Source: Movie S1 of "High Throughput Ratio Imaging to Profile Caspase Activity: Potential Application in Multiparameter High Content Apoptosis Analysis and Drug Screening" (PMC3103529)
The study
The authors make cancer cell lines that stably carry fluorescent sensors for active caspases (enzymes of apoptosis) and test whether live imaging of these cells can be used to profile and screen drugs.

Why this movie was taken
It is part of checking that the sensor works in living cells. MCF7 human breast cancer cells carry SCAT3, in which ECFP (donor) and Venus (yellow acceptor) are joined by a linker with a DEVD site, preferred by caspase 3/7. With the linker intact, energy passes from ECFP to Venus (FRET) and the cell looks green; if it is cut, FRET falls and the cell looks more cyan-blue. Single panel, apparently a merge of the CFP and FRET channels. The cells were given camptothecin, a DNA topoisomerase inhibitor (dose not stated for this movie). Inverted fluorescence microscope, 20x objective, one image every 10 min after drug addition; 115 frames, so about 19 h if every time point is kept. No clock or scale bar.

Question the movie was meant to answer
Does the sensor signal change in individual cells after the drug, and if so when, in which cells, and alongside what changes in cell shape?

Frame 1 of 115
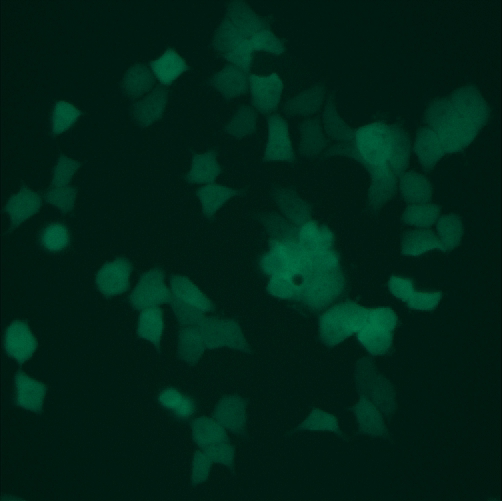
These MCF7 breast cancer cells are still in their starting state, with SCAT3 apparently intact throughout the field: every cell shows the high-FRET appearance, and none stands out as shifted toward ECFP. Most cells are spread and angular, many joined in epithelial islands with some piled into a thicker mound, so they are attached and keep their cell contacts. The sensor fills the cell bodies, and differences in brightness probably reflect expression level and cell thickness rather than caspase activity, which is read from the donor-to-acceptor balance. A few cells are round and bright, including a close pair; they could be dividing, loosely attached or already stressed, but their FRET looks unchanged.

Camptothecin is known to trap topoisomerase I on DNA, and replication forks that run into these complexes create double-strand breaks. Damage signalling can then permeabilize mitochondria, releasing cytochrome c, which activates caspase-9 and then the executioner caspases. MCF7 cells are known to lack functional caspase-3, so DEVD cleavage here would probably rest mainly on caspase-7. Because damage depends largely on S phase, I would expect a delay of hours and cells responding at different times. The experiment asks when each cell loses FRET, and whether shrinkage, rounding or blebbing accompanies it.

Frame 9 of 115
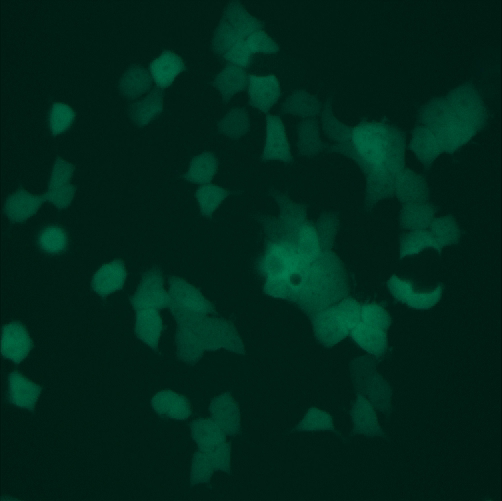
About 80 minutes into camptothecin, the cells show no sign of executioner caspase activity: SCAT3 keeps its high-FRET appearance throughout the field, and no cell collapses or blebs. This fits the expected delay, since DNA damage must first build up and then be relayed to mitochondria, though neither step is visible here.

The cells still remodel their adhesions and cytoskeleton. The thick mound gradually flattens, its cells spreading outward at the margin and filling the gap to the neighbouring island. The close bright pair broadens and flattens into an oval, which argues against early death; they may be daughters respreading after division, or cells that had attached loosely. The isolated round cell stays round without losing FRET, so rounding alone does not report caspase activation.

Several angular cells, such as the small pair beside the mound, have softened corners and shorter tips. This is probably ordinary protrusion and retraction, although mild early stress cannot be excluded.

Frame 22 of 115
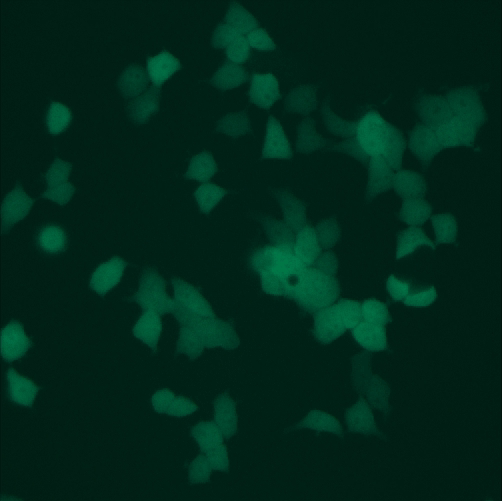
About three and a half hours into camptothecin, the cells are changing shape before any executioner caspase activity is detectable: SCAT3 keeps its high-FRET appearance everywhere, and no cell blebs or collapses.

The epithelial islands gradually loosen and compact into distinct, more rounded cells. In the chain beside the mound, cells bulge individually and one pulls away from its neighbours; the crescent resolves into two cells, and borders sharpen in the uppermost island. The mound's broad flank draws in, reversing its earlier spreading. Cells are probably retracting their lamellae as actomyosin tension outweighs adhesion. This could be early drug stress, but without untreated cells, ordinary motility or culture conditions remain possible. Slightly brighter compact cells fit thickening rather than cleavage, since the FRET appearance holds.

The oval pair now separates into two attached lobes, one elongating, which supports two living, motile cells. The isolated round cell remains unchanged, making prolonged mitotic arrest or poor attachment likelier than ongoing apoptosis.

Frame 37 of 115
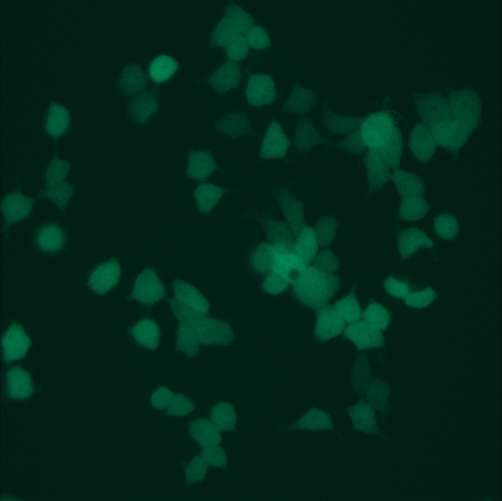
About six hours into camptothecin, the cells continue to retract and separate, but executioner caspase activity remains undetectable: SCAT3 keeps its high-FRET appearance, even in the cells that round most. No cell blebs or fragments.

Individual cells are drawing in their corners at different times. The brightest cell of the upper trio loses its corners and about an eighth of its projected area, ending compact and rounded with one blunt edge, and the outlying cell beside the chain rounds gradually. Two cells left of the mound lose their shared contact, and cells at the mound's edge become more distinct. Actomyosin contraction with weakening adhesion probably drives this, perhaps as a damage response; mitotic rounding is possible for the upper-trio cell, although it does not become a full sphere.

Retraction is not universal. One cell in the cluster below the mound extends a pointed process, and the lower spindle cell keeps a long, thin tail, so cytoskeletal control persists. Rounding and separation therefore precede any visible DEVD cleavage, and may not commit a cell to death.

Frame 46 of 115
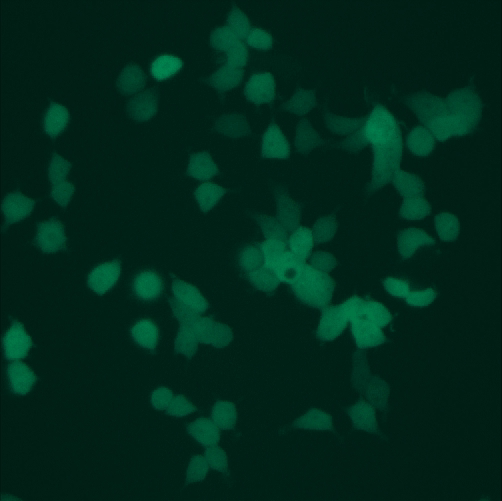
About seven and a half hours into camptothecin, SCAT3 keeps its high-FRET appearance throughout the field, so executioner caspase activity remains undetectable. No cell blebs or fragments.

Rounding now proves reversible. The long-isolated round cell flattens and puts out short projections around its edge, so it can still rebuild adhesions, which argues against its having been dying. It does not visibly split in two, so a completed division is unsupported, though mitotic exit without division remains possible. The bright upper-trio cell only lengthens slightly and does not respread.

Other cells go the opposite way. An angular cell left of the mound pulls in its corners within about 40 minutes around the middle of the interval and becomes spherical, and one beside the right-hand island rounds more gradually. The first is quick and complete enough that entry into mitosis explains it at least as well as stress retraction; no DNA label tells them apart. Contacts also shift both ways: mound cells become more distinct, while the cluster below draws together. Actomyosin tension and adhesion are probably being rebalanced cell by cell, with any contribution from DNA damage still unproven.

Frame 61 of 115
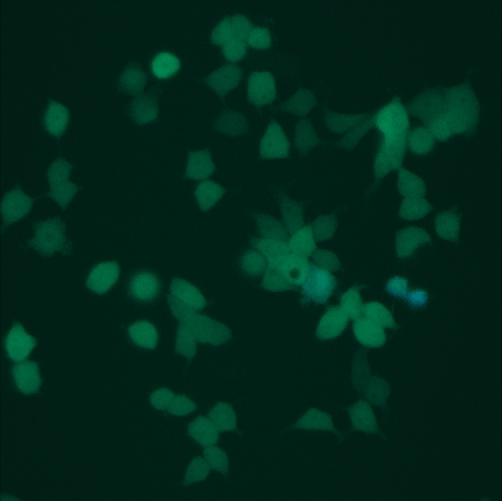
Executioner caspases have now switched on in three cells, first detectably at about nine hours. In the large cell on the mound's lower flank, SCAT3 starts shifting toward ECFP just as the cell's outline narrows; FRET then falls clearly over the next hour and the edge becomes knobbly, probably blebbing. Detectable cleavage and the first contraction therefore begin together here, within a frame or two, and blebbing follows. In the attached pair, one cell loses FRET and contracts within half an hour, and its partner starts about 30 minutes after it. If they are sisters, shared damage or protein levels could explain the close timing.

The long delay followed by a rapid switch fits mitochondrial permeabilization activating mainly caspase-7. In other cells caspase cleavage of ROCK1 drives forceful contraction and blebbing, and caspase-3 can do this cutting [PMC8087448]; caspase-7 would probably have to stand in for it here. Neighbours in contact keep high FRET, so the decision is cell by cell. The round cell left of the mound and the ragged, flattened one also keep high FRET, as does the upper-trio cell as it rounds further, confirming that rounding alone is a poor predictor.

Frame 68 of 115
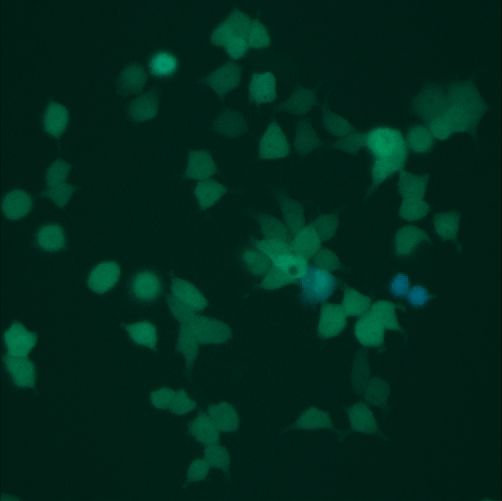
Executioner caspase activity runs to completion in the attached pair: over roughly the first 40 minutes SCAT3 loses most of its remaining FRET in both cells, which then hold a strongly donor-like appearance. The plateau probably means the sensor is nearly all cut, not that caspase-7 has stopped. Their knobbly outlines smooth into compact balls, so active blebbing seems to subside. The mound's lower-flank cell shifts further but stays mixed, through slower cleavage or overlap with an intact neighbour. Adjoining cells keep high FRET, so death has not spread by contact.

By about eleven hours the round upper-trio cell, previously a bystander, becomes the fourth to lose FRET, shrinking by about a tenth as it shifts. The blocky cell below the uppermost island is only just beginning to follow, having already contracted slightly.

Other cells round with FRET intact: the angular cell at the left, the ragged one below it, which draws in its projections, and the long bright cell above the chain, which contracts into a compact mass. The uppermost island and the oval cell beside the lower-left cluster instead regain corners, so shape control persists.

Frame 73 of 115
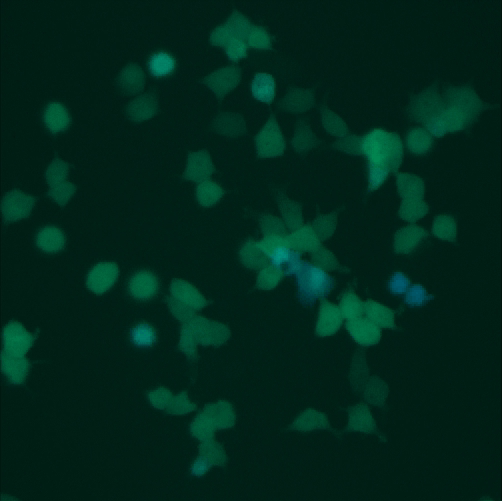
Executioner caspase activity now recruits a second, denser wave of cells, with four clear new SCAT3 shifts toward ECFP starting within about half an hour of each other, between roughly 11.2 and 11.7 hours. The blocky cell below the uppermost island is the earliest, contracting modestly as it shifts but staying angular. The mound cell around the dark, probably vacuolar hole and the cell beside the lower-left cluster start almost together shortly after it; the mound cell then loses FRET fastest. The lower-left cell, which had just regained corners, rounds as its FRET begins to fall, so recovered shape did not predict survival. The lowest cell of the bottom cluster follows. The upper-trio cell continues to shift at a pace like the blocky cell's.

Late in the interval, the tapered end of the bright mass above the chain becomes donor-like while the rest stays high-FRET. Because a soluble sensor mixes quickly within one cytoplasm, this mass probably contains two cells, not the single cell described earlier.

Scattered onsets fit cell-to-cell differences in damage and apoptotic threshold. The round cell at the far left respreads with FRET intact.

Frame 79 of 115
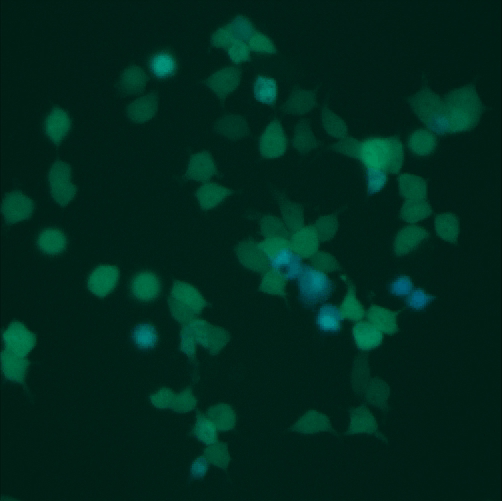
Executioner caspase activity spreads clearly to three more cells by about 13 hours, each in contact with neighbours that keep high FRET. A small cell at the lower edge of the right-hand island shifts first, at roughly 12.2 hours. In the cluster below the mound, the outer cell nearest the mound follows within about ten minutes; 20 minutes later its SCAT3 is clearly cleaved and it contracts into a ball, pulling away from its partners. The apical cell of the uppermost island starts shortly afterward and is still mixed.

Two slower changes begin near the end. The lower cells of the lower-left cluster and the upper-left cell of the bottom cluster drift faintly toward ECFP while still spread, perhaps through weak caspase-7 activity.

The tapered cell below the bright mass loses more FRET behind a sharp border, strengthening the two-cell reading. The cell around the mound's hole becomes more donor-like, and the lowest cell of the bottom cluster shrinks and separates. The upper-trio and lower-left cells remain intermediate but are still losing FRET.

Survivors still remodel: the dying cluster cell's neighbour narrows toward the mound, while the upper far-left cell elongates with FRET intact.

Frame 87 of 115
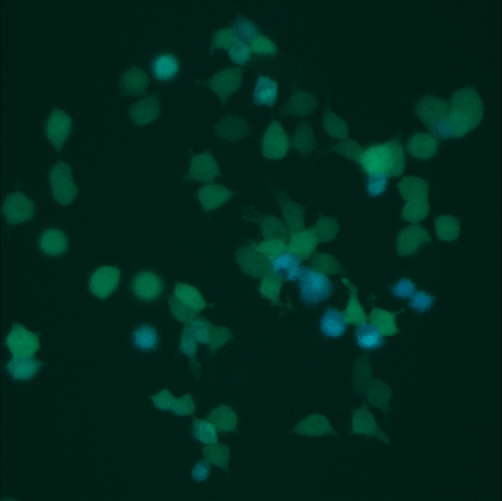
Executioner caspases switch on in at least three more cells by about 14.3 hours, at quite different speeds. In the cluster below the mound, the lowest cell begins losing FRET at about 13 hours. Within 20 to 40 minutes its SCAT3 is clearly donor-like as it becomes a compact ball, while the two partners between it and the earlier casualty keep high FRET. The lower cell of the far-left pair first pulls in its tail; its body compacts only after FRET starts to fall, near the end. Tail withdrawal thus comes slightly before detectable cleavage, but the body's contraction does not. The lower cell of the uppermost island rounds and shifts more gradually.

The slow drifters go on: the lower cells of the lower-left cluster and one cell in the bottom cluster become more donor-like without collapsing, possibly reflecting weak caspase-7 activity. The joined pair above the bottom cluster is contracting and barely starting to shift. The first cluster casualty and the lower-left ball continue toward the donor-like state, whereas the upper-trio cell remains intermediate.

Most cells still retain FRET, but survivors are not unchanged: the right-hand island withdraws its pointed processes, and a mound cell leaves what are probably retraction remnants.

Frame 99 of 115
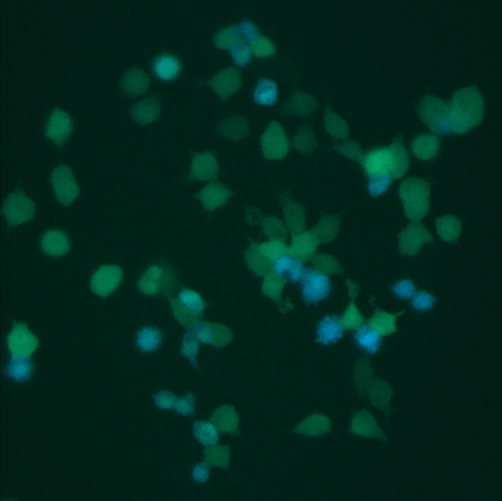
Executioner caspases keep recruiting cells through about 16.3 hours, now most visibly in the lower-left cluster. Its uppermost cell starts shifting toward ECFP at about 14.7 hours, then rounds over the next 40 minutes, so cleavage precedes rounding here; the cell beneath it keeps high FRET. The lower cells of this cluster, which began drifting earlier, continue at a slower pace. The joined pair above the bottom cluster loses FRET nearly in step as it contracts into two small bodies, perhaps sisters with similar apoptotic thresholds. The lower far-left cell becomes strongly donor-like, completing its earlier onset. After about 15.3 hours two more cells begin to shift faintly: the elongated chain cell touching the bright mass and the dim cell below the round upper-trio cell.

The two casualties below the mound, smooth balls until now, become knobbly late in the interval, well after most of their SCAT3 was cleaved. Cortical contraction and blebbing can therefore appear long after sensor cleavage.

A long-rounded cell beside the lower-left cluster abruptly breaks into bright lobes with a dim, broad skirt, yet keeps high FRET. This could be abnormal mitotic exit, or blebbing or injury without detectable DEVD cleavage; a clean division is not evident.

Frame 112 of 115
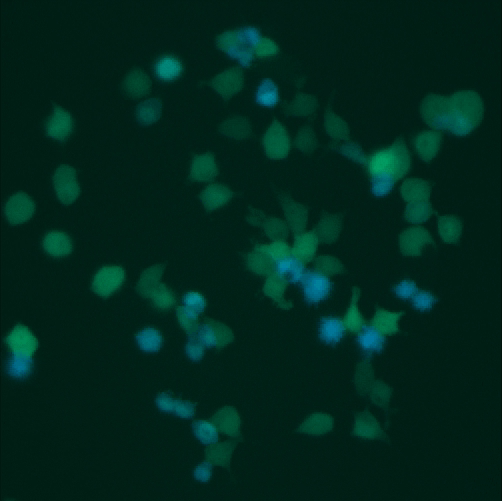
Executioner caspase activity is still advancing at about 18.5 hours, mostly through gradual shifts. The elongated chain cell touching the bright mass drifts further toward ECFP without rounding, whereas the dim cell below the round upper-trio cell compacts as its SCAT3 shifts. From about 17.5 hours the middle cell of the right-hand chain also starts to shift while smooth and rounded. The donor-like area at the right-hand island's lower edge broadens because a second, brighter body beside the first casualty joins in. The upper-trio cell is still smooth and intermediate after some seven hours, its FRET level for the last few, so sensor cleavage can apparently stall short of completion.

Earlier casualties progress further. Lower-left cluster cells lose more FRET as a tapered tail retracts, and the donor-like cells of the uppermost island turn lumpy, probably blebbing or fragmenting.

The lobed, skirted cell resolves into two high-FRET bodies that respread, so my earlier injury reading weakens and late mitotic exit, perhaps with division, becomes likelier. The waisted form at the right is different: it is two long-standing chain neighbours whose shared border sharpens again, not a division. Most mound cells keep FRET, so many cells remain below the apoptotic threshold.

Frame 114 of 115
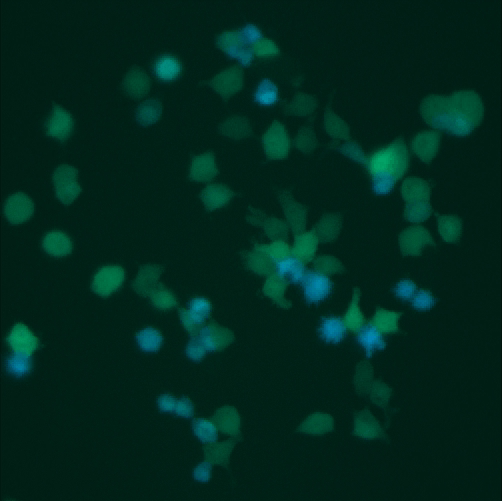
By about 18.8 hours no further cell has clearly switched on executioner caspases within these 20 minutes, while cells already committed keep cleaving SCAT3 and reworking their cortex. In the right-hand chain, the middle cell continues to drift toward ECFP while still smooth and rounded. The cell above it keeps high FRET across a sharp border, so the shift belongs to one cytoplasm.

Bleb dynamics persist in the casualties. The one on the right below the mound bulges broadly, then pushes out a narrow knob within 20 minutes, although its SCAT3 has been largely cleaved for hours. Actomyosin contraction may therefore still be running, although a failing membrane could also bulge. The donor-like lobes in the uppermost island also rearrange, and the joined pair becomes more compact and distinct.

Many cells still show high FRET and continue to remodel: the upper high-FRET cell beside the lower-left cluster loses its pointed tip and spreads raggedly. Over this exposure, camptothecin treatment has thus been followed by asynchronous, incomplete killing, with cleavage tracking death more reliably than rounding does.

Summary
Camptothecin is known to trap topoisomerase I on DNA, and the resulting replication damage can permeabilize mitochondria and activate executioner caspases. In MCF7 cells, which are known to lack functional caspase-3, SCAT3 cleavage probably reports mainly caspase-7, but this is an inference: one study found no DEVD-cleaving activity in staurosporine-treated MCF7 cells [PMC2376174]. For nearly nine hours the sensor kept high FRET throughout the field, while cells retracted, separated, rounded and in one clear case respread, so they still controlled adhesion and cortical tension.

At about nine hours three cells began losing FRET. The two attached ones finished most of the change by about 11 hours. A denser wave began at about 11 hours, with five onsets by roughly 11.7 hours, and new onsets continued until about 17.5 hours, many of the later ones more gradual. Strongly shifted cells usually shrank into compact balls, and several became knobbly or blebbed. Neighbours in contact often stayed intact. By the end roughly two dozen of some 60 cells, about a third of the cell area, were shifted, and most mound cells still had high FRET. Killing was therefore asynchronous and incomplete, consistent with cell-to-cell differences in damage and apoptotic threshold.

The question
Partly answered. The signal clearly changes in individual cells: none by frame 46, three by frame 61, then scattered recruitment through frames 68, 73, 79, 87, 99 and 112. Strong FRET loss usually accompanies shrinkage, but the order varies: the mound's lower-flank cell narrowed as its FRET began to fall, the uppermost lower-left cluster cell shifted about half an hour before rounding, and the lower far-left cell pulled in its tail just before its shift. Rounding alone predicts poorly, since round cells kept FRET for hours or respread (frames 37, 46, 114). A merged view without calibrated ratios, untreated cells, a caspase inhibitor or an uncleavable sensor cannot prove that camptothecin or caspase-7 caused the changes. Overlapping cells blur some onset times.

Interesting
1. Attached pairs died nearly together: in one the onsets were about 30 minutes apart, at 9.3 and 9.8 hours (frame 61); in the other both cells began at about 14.3 hours (frames 87, 99). They may be sisters sharing damage or apoptotic protein levels; with the death ligand TRAIL, newly born sisters die at similar times [PMC4461398]. Synchrony is fairly certain, kinship is not. Track lineages before treatment and compare sisters with unrelated touching neighbours.

2. The round upper-trio cell began shifting at about 11 hours, at first as fast as a neighbour that went on to near-full cleavage, then slowed and levelled off after about 15.5 hours at some 40% of the shift in fully donor-like cells (frames 68, 87, 114). It also shrank by about an eighth at onset and regained its size. Caspase-7 may be weak or restrained by XIAP, perhaps allowing survival. The intermediate plateau is fairly certain, though expression level or channel balance could contribute. Calibrate ratios, add a mitochondrial-permeabilization reporter, deplete XIAP, and follow the cell after drug washout.

3. The two early casualties below the mound were smooth and compact at about 14 hours (frame 87) but knobbly by frame 99, and one extended a knob near frame 114. Contractility may outlast most cleavage, or membrane integrity may be failing. Late reshaping is quite certain, its cause is not. Image myosin and a membrane-impermeant dye, with and without ROCK inhibition.

